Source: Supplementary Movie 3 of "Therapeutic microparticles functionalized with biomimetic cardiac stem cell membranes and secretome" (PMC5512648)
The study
The authors make polymer (PLGA) microparticles loaded with conditioned medium from human cardiac stem cells, cloak them with membrane fragments of those cells, and test them on cultured heart cells and in a mouse model of myocardial infarction. The particles are made about the same size as the stem cells.

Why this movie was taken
It is part of the in vitro tests of how CMMPs and heart cells interact. CMMPs are co-cultured with attached neonatal rat cardiomyocytes in plain Iscove's modified Dulbecco's medium and followed by time-lapse imaging. The view is a single greyscale panel that looks like transmitted light; no fluorescent marker is visible. There are 55 frames, with no clock, scale bar or labels. Frame interval and total duration are not given. Nothing printed in the frames says which objects are CMMPs and which are cells. Uncloaked particles were examined separately as a control.

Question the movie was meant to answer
How do CMMPs behave over time when they are in culture with attached cardiomyocytes, and do their position, orientation or contacts with the cells change?

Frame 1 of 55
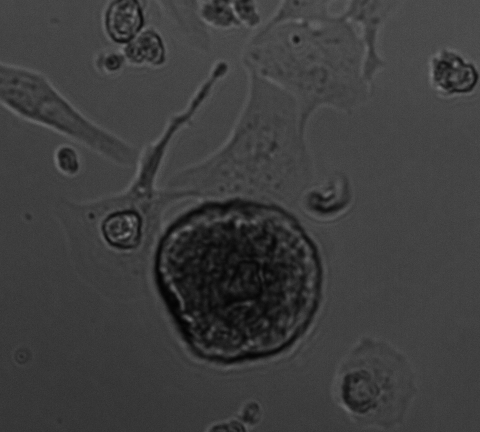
Attached neonatal rat heart cells share this dish with synthetic microparticles. The cells grip the substrate through integrin adhesions and spread as thin, nearly transparent sheets. Actin-driven protrusions let them probe their surroundings, and cardiomyocytes can also contract. A CMMP has no cytoskeleton or metabolism: its PLGA body slowly releases stem-cell factors, while its cloak of stem-cell membrane carries surface proteins that could bind neighbouring cells. Any turning or travel of a particle must therefore come from outside, from cells pulling or pushing it or from fluid drift. The movie tests whether such contacts form and move it.

The large, dense, granular sphere is very probably a CMMP. A solid polymer body scatters far more light than a spread cell, and matching spheres, also about four times as wide as the small rounded bodies, are the evident particles in the study's companion movies, including its uncloaked control. It sits against the lower margin of a broad, flat cell, and a second thin cell, which bears a long, knob-tipped process pointing away from the sphere, lies along its side and spreads a faint lamella beyond the squarish body. Overlap in projection does not prove adhesion. Other cells are spindle-shaped or only partly spread, and the small rounded bodies are probably unattached or dying cells. The sphere's flattened flank and uneven surface texture should reveal any later rotation; one frame shows neither beating nor movement.

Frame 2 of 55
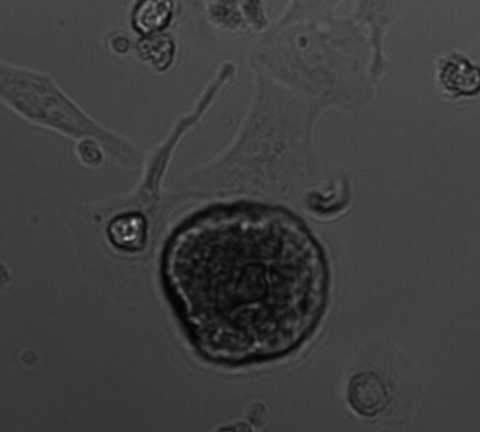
The large sphere neither turns nor travels relative to the attached cells, so nothing yet shows a cell pulling on it. The long process, the broad cell and the sphere all shift together by about the same small amount, which is stage drift rather than migration. The sphere's flattened flank and surface creases keep their orientation. Firm anchorage would explain this, but so would a heavy particle simply resting on the dish.

The small rounded bodies behave differently. One moves against the flank of the spindle-shaped cell, and the members of the upper cluster swing around one another while remaining grouped. They are probably loosely held and carried by fluid, although brief tugs from cells remain possible. The squarish body beside the sphere keeps its place over the thin cell and may be attached to it.

The thin cell margins fade because focus changed, so this is not evidence of retraction. The process keeps its length and shape.

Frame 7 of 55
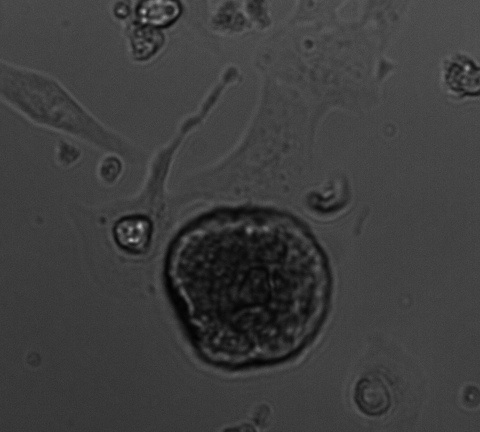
The large sphere gives only a small wobble: early on it tips about 5 degrees clockwise and slips a few percent of its diameter relative to the attached cells, then eases about 3 degrees back. Otherwise its surface creases and flattened flank keep their orientation and it shifts with the attached cells as the stage drifts. So it is not rigidly fixed, although any pull from the cells is too weak, or too balanced, to carry it away; a settled particle nudged by fluid would look the same.

The small bodies remain mobile. The one beside the spindle cell slips past its flank toward the tip, weakening any case for firm attachment there. A second, granular body crosses from outside the view to the same cell in uneven steps, as expected of something carried by fluid. The upper cluster rearranges early, then mostly stays put, so its members probably cling to one another.

The broad cell is the one attached cell that may be changing shape: the thin strand at its far edge gathers into a short, dark triangle, probably local retraction or ruffling, although focus changes obscure its margin. The crescent near the sphere does not share the drift, so it is probably dirt in the optics, not a cell contact.

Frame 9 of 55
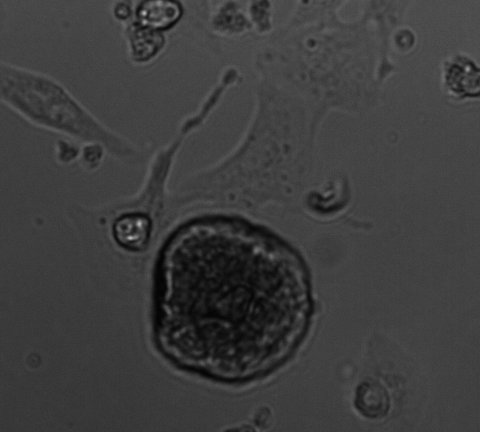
The large sphere now makes its first large move independent of the cells. After staying still at first, it turns clockwise by roughly 25 degrees within one frame interval and shifts about a tenth of its diameter away from the broad cell, over the thin cell. The flattened flank and surface creases turn together, so the body pivots as a unit in the plane of the dish rather than rolling over. The attached cells barely shift, which rules out stage drift.

The sphere was therefore not firmly anchored. A tug from the thin cell or the sudden loss of a weak adhesion could cause this off-centre pivot, but so could a push from fluid. The attached cells show no matching contraction. Loose bodies still come and go, and the one by the spindle cell doubles back to meet the granular body there, so flow remains plausible.

The strand above the broad cell's dark triangle is visible again, which weakens the earlier suggestion of retraction.

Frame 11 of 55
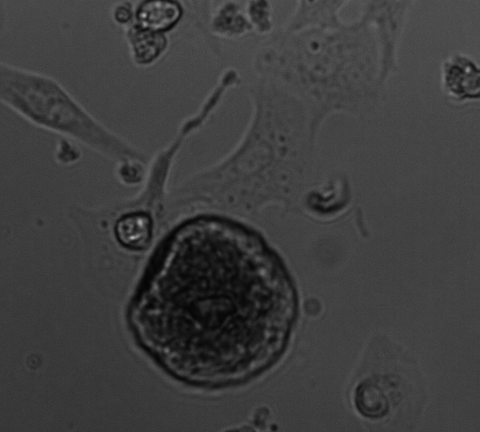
The large sphere keeps pivoting clockwise in the plane of the dish and travelling away from the broad cell's underside, over the thin cell. It moves slowly at first and then faster, turning roughly another 25 degrees and shifting a little over a tenth of its diameter. Its flattened flank now faces the squarish body, which stays put on the thin cell.

A second step in the same direction makes one chance jolt less likely. Meanwhile the loose body below the spindle cell moves the opposite way, toward the thin cell, so a uniform current does not explain both, although local eddies might. The thin cell could be drawing the sphere along through adhesions and actin traction, but its process shows no matching pull or shortening.

The broad cell's dark triangle has thinned back into a strand, more consistent with reversible ruffling or focus than with lasting retraction.

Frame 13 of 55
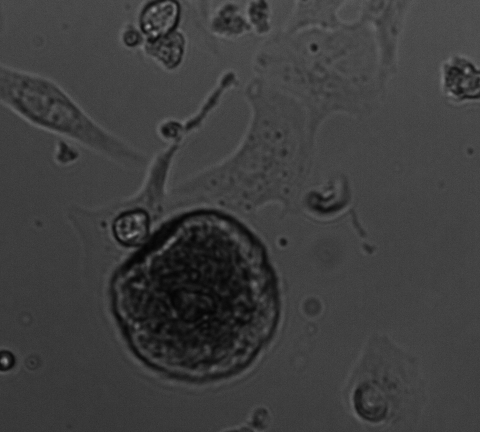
The large sphere, the probable CMMP, continues its clockwise pivot over the thin cell until its flattened flank meets the squarish body, at least in projection. It turns about 7 degrees at first without travelling, then another 13 or so while shifting roughly a tenth of its diameter in one frame interval. This third move in the same sense, again in jumps, would fit repeated slipping and regripping of weak adhesions, though no cell visibly contracts. The squarish body is not pushed aside, so it may be firmly attached and could now act as a stop or pivot.

Fluid is still a strong rival explanation. The upper cluster turns counterclockwise as a group, and a thin filament beyond the sphere swings widely and back. The loose body at the spindle cell's tip jumps onto the thin cell's long process, which neither bends nor shortens, so capture is possible but unproven.

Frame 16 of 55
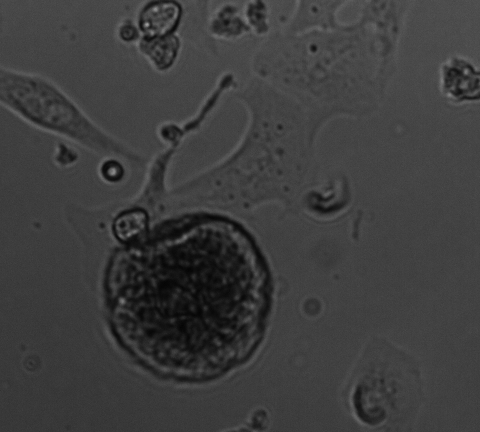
The sphere's clockwise turn is running down with the squarish body lodged against it. The body stays fixed on the thin cell while the sphere turns about 10 degrees in each of the first two intervals, then only a few in the third, and shifts roughly a twentieth of its diameter. The squarish body now fits into a notch in what earlier looked like a simply flattened flank. Probably this body is held by the thin cell and acts as a stop, but binding between it and the sphere would look the same. The notched face looks broader and the central texture has changed, so some out-of-plane tilt may accompany the pivot, although focus could contribute.

The loose body on the long process has kept its place, supporting retention there, yet the process does not bend or shorten. A smooth round body travels quickly toward the spindle cell's tip, turning partway, so fluid still moves unattached material and could be turning the sphere too.

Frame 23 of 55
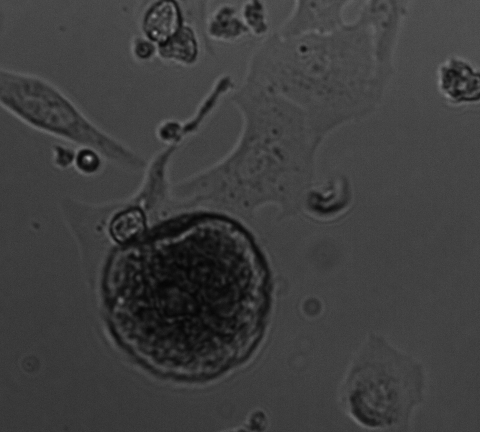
The sphere, the probable CMMP, has stopped advancing but is not still: it rocks around one orientation, swinging nearly 8 degrees counterclockwise and then about as far back clockwise, with shifts of a few percent of its diameter, so it ends within a degree or so of where it began. The attached cells show only slow stage drift. The squarish body stays at its notch and just tilts slightly, so lodging or a springy adhesion there may be limiting rotation in both directions. Loose material is still moving, so fluid could supply the push. The upper cluster turns counterclockwise, mostly in one step, then holds, while the smooth round body jitters back and forth before ending beside the granular body under the spindle cell.

The attached cells are also active. The dark granule in the broad sheet moves farther than the drift, probably by intracellular transport or cytoplasmic rearrangement, and the sheet's concave edge changes contour. An internal boundary and two nucleus-like regions suggest that the "broad cell" is really two adjoining cells. The isolated cell's dark crescent fades gradually, consistent with flattening as it spreads, though focus may contribute. None of this visibly pulls the sphere.

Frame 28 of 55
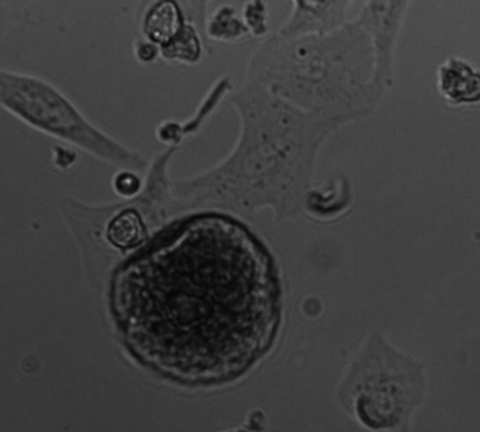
The sphere, the probable CMMP, now unwinds beyond its earlier rocking. After turning only a few degrees at first, it turns counterclockwise by roughly 15 degrees in all, mostly in the last two frames, and shifts about a twentieth of its diameter away from the squarish body. Its flank and surface speck turn together while the attached cells stay put. The notch contact opens, so the earlier lodging was reversible. The squarish body stays on the thin cell but tilts slightly in the same sense, perhaps through a remaining link.

Reversal weakens the idea of steady one-way traction. Release of elastic strain in adhesions could produce recoil, but changing fluid flow could too. The smooth round body moves to the thin cell's base early, before the sphere's main turn, then lingers there, perhaps weakly held. No cell visibly contracts in step with the turn.

The isolated cell's crescent is sharply visible again, so its earlier fading is poor evidence of spreading.

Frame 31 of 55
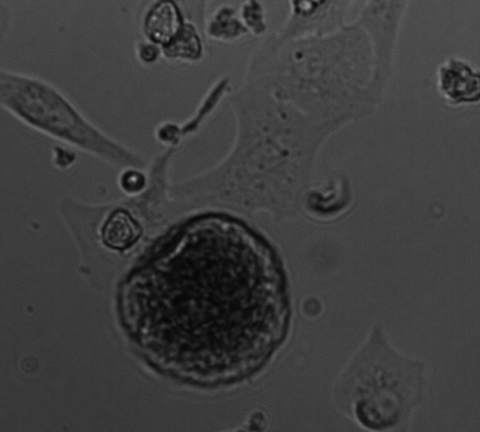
The sphere, the probable CMMP, keeps unwinding counterclockwise and backs further from the squarish body. It barely changes at first, then, mostly in the last interval, turns in all about 10 degrees and shifts about a twentieth of its diameter. Its crease steepens and its surface speck drops together, so it still pivots as one body.

The squarish body creeps the opposite way over the thin cell, by about a sixth of its own width, and tilts counterclockwise too. Calling it fixed to that cell was too strong; it is probably held loosely. Bodies parting in opposite directions fit a relaxing or breaking contact better than a uniform current, although local eddies remain possible. No attached cell visibly pulls either body: the long process keeps its length.

The smooth round body only jitters at the thin cell's base, consistent with weak retention. Inside the broad sheet, the dark granule drifts gradually past stationary landmarks, probably by intracellular transport.

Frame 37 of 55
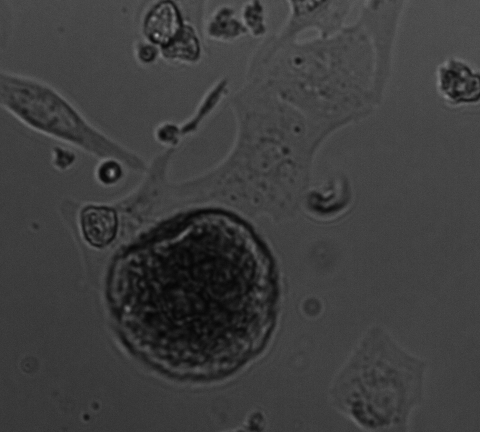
The sphere, the probable CMMP, changes direction again. It first jogs about 6 degrees clockwise and straight back, creeps a little clockwise, then in the last interval turns clockwise by roughly 10 degrees and shifts under a tenth of its diameter over the thin cell. Its crease and surface speck turn together, so it still pivots as one body.

The squarish body creeps over half its own width toward the thin cell's far margin, mostly before the sphere's jump. The sphere then jumps in the same direction without closing the gap. A lagging, stretchy link or gradual transport by the thin cell would fit this, but no tether or pulling is visible, and fluid could carry both. The smooth round body leaves the thin cell's base and partly returns, so any retention there was temporary.

The attached cells are remodelling: a thin slit at the broad sheet's far border widens into a lens-shaped gap, probably from local retraction or ruffling between neighbours. The isolated cell's crescent gives way to a flatter, granular region, reviving the possibility of spreading, though focus may contribute.

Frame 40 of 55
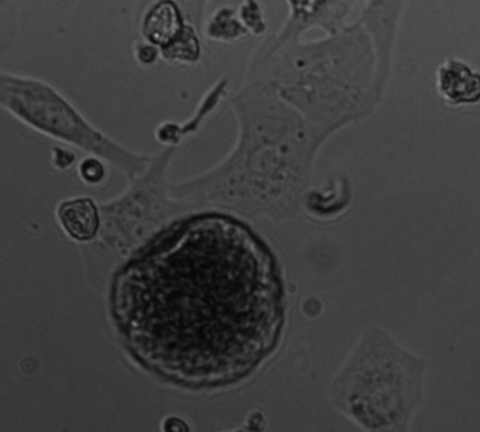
The squarish body and the sphere, the probable CMMP, move apart, which weakens the idea of a link drawing the sphere along behind. The squarish body speeds up across the interval, travelling over half its own width to the thin cell's far margin and tilting counterclockwise. The sphere reverses again, mostly after the first interval: it turns about 8 degrees counterclockwise and backs off by roughly a twentieth of its diameter. Continuous outward motion of the squarish body fits transport on the thin cell's surface, perhaps by actin flow, better than the round body's back-and-forth jumps do. The thin cell's faint outer margin shows no clear advance meanwhile, so the squarish body seems to cross an existing lamella rather than ride an expanding edge; fluid remains possible.

The attached cells are now visibly active here. The spindle cell's pointed tip broadens into a fan against the thin cell, probably a lamellipodium forming a contact, while granular cytoplasm shows in the widening gap between the two bodies. The broad sheet's lens-shaped gap persists, supporting a real opening.

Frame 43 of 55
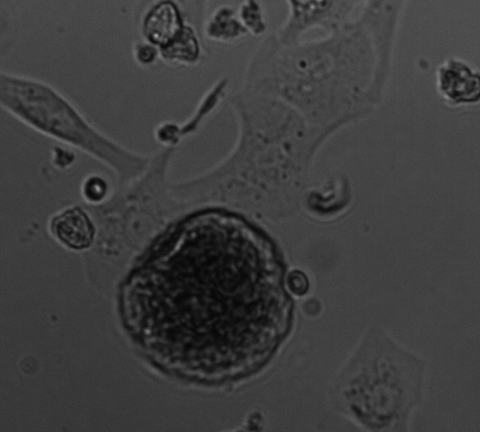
The sphere, the probable CMMP, and the squarish body keep separating. The sphere first turns slightly clockwise, then about 10 to 15 degrees counterclockwise, mostly in one step, while shifting roughly a twentieth of its diameter farther away; the attached cells stay put.

A small ring-shaped body, probably loose, hops past the sphere, overlapping it in projection before ending at its far edge. It moves along that flank while the round and squarish bodies travel the opposite way on the other side. Opposed motions on the two flanks match the sphere's later counterclockwise turn, favouring a local swirl of medium over cell traction, although the initial clockwise turn does not fit a steady swirl.

The squarish body also stops moving outward and slides along the thin cell's margin while turning, weakening my case for steady actin-driven transport. The spindle cell's broadened tip remains against the thin cell, so that contact persists. The isolated cell now shows a clearer nucleus-like centre, consistent with flattening, though focus may contribute.

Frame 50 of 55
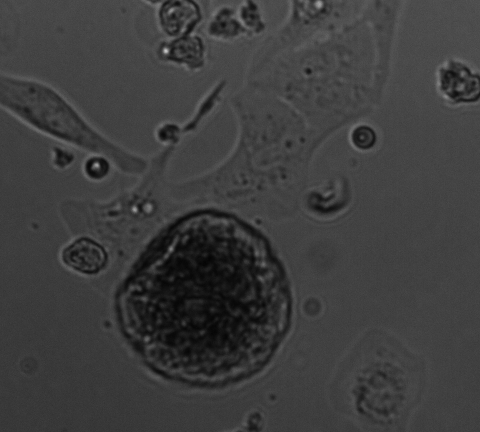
The attached cells are now the active part, while the sphere nearly stalls in orientation: it turns only about 5 degrees counterclockwise, with small swings. Its central texture nevertheless changes abruptly late in the interval, while its outline and surface speck keep their places and the cells stay equally sharp, so it may have tilted slightly out of plane. The ring-shaped body leaves its far flank and hops away toward the broad sheet's edge, so it was never firmly bound. The squarish body slides the opposite way, mostly early, then stops. That would suit the proposed swirl, but the smooth round body moves against it and the sphere hardly responds, so one swirl driving the sphere looks less likely.

As the squarish body slides off, it uncovers the thin cell's flat outer corner, a lamella present from the start rather than new spreading. Two bright, vesicle-like spots appear abruptly inside this cell at the end, probably vacuoles or swollen vesicles, and the upper cluster rearranges shortly before. In the broad sheet, the lens-shaped gap shrinks to a slit, so neighbouring margins are probably spreading back over it. The isolated cell's outline rounds and its granules ring the nucleus-like centre, which fits further flattening.

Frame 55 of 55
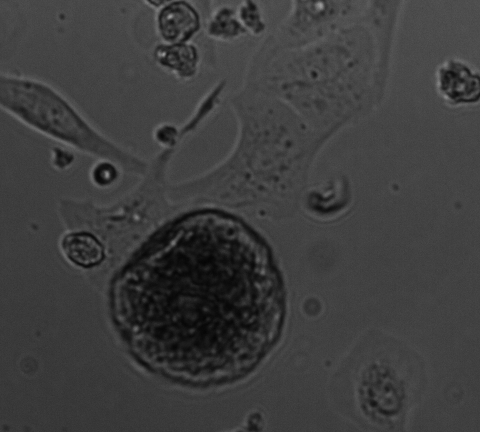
The sphere, the probable CMMP, reverses once more and then settles. It turns clockwise by about 8 degrees and shifts a few percent of its diameter toward the squarish body, mostly early, then only wobbles by about 3 degrees. The squarish body slides along the thin cell's margin in the same sense as the sphere's facing flank, so the same fluid motion or a drag from the cell beneath could move both. The smooth round body jitters back and forth meanwhile, so loose material is still being stirred.

The thin cell's flat margin persists. Of the two bright vesicle-like spots inside it, the larger vanishes late, perhaps by fusion or collapse, though focus could hide it. In the broad sheet the remaining slit closes to a faint line, and granules rearrange, probably by intracellular transport.

Overall, the sphere stays beside the same cells while pivoting both ways, which suggests loose, reversible contact rather than firm anchorage or steady traction. No beating is visible, but with an unknown and probably long frame interval this says little about whether the cells contract.

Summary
Attached heart cells can probe, spread and pull, whereas a CMMP should move only under outside forces. The large sphere, very probably a CMMP, stayed beside the same cells throughout. Apart from a wobble of about 5 degrees it held still through frame 8, then pivoted clockwise by roughly 90 degrees in jumps between frames 8 and 16, sliding over the thin cell until it met the squarish body. Through frame 23 it made no net turn but rocked by up to 8 degrees either way, then swung both ways in steps of about 5 to 15 degrees as that body moved off. By frame 55 it was still some 75 degrees from its starting orientation and about a quarter of its diameter from its starting position. No cell visibly pulled it, so weak adhesion with intermittent traction and fluid motion both remain possible.

The cells became more visibly active later. A slit at the broad sheet's border widened to a lens by frame 37, narrowed by frame 50 and closed by about frame 52. The spindle cell's tip fanned against the thin cell by frame 40, and two bright vesicle-like spots appeared in the thin cell at frame 50. That cell's flat outer lamella was present from frame 1. The isolated cell probably flattened. No beating was seen, but the frames may be too sparse to catch it.

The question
The movie largely answers this for position and orientation. The particle wobbles slightly in frames 1–8, turns clockwise in frames 9–16, rocks in place to frame 23, unwinds by frames 28–31, and keeps reversing to frame 55. The attached cells barely shift during these turns, which rules out stage drift.

Contacts are less certain. The sphere overlaps or borders the thin cell throughout, and its contact with the squarish body, seen in frames 13–23, opens by frame 28. Overlap does not prove adhesion, however, and loose bodies were also being carried about. The movie shows loose, reversible association, not membrane-mediated binding. It includes no uncloaked control; the study's uncloaked control movie concerns synchrony with beating, so it does not test this slow turning.

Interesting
The sphere's motion is mostly reversible rocking around a few orientations, as if something springy held it. Spheres of the same look and relative size are the evident particles in the companion movies, so a self-moving cell aggregate is unlikely. A weak tether to the thin cell is my guess, with low confidence. Labelled cloak and cell membrane, compared with uncloaked particles under gentle flow, would test it. One small body, in contrast, stays on the thin cell's process from frame 13 to frame 55 while the smooth round body keeps moving, so retention on cells differs between bodies.

The thin cell seems to flatten: the thick, dark base of its process in frame 1 becomes a broad, granular sheet by frame 40, although its outer lamella already existed. This could be spreading triggered by contact with the spindle cell or by released factors. I am moderately sure of the shape change and unsure of its cause. Actin imaging with and without CMMPs, and with conditioned medium alone, would help.

The gap at the broad sheet's border opens and then closes, suggesting reversible junction remodelling. I am fairly confident it is a real opening. Live cadherin and membrane labels, with Rac or myosin inhibition, could show how it closes, and troponin staining whether these are cardiomyocytes.

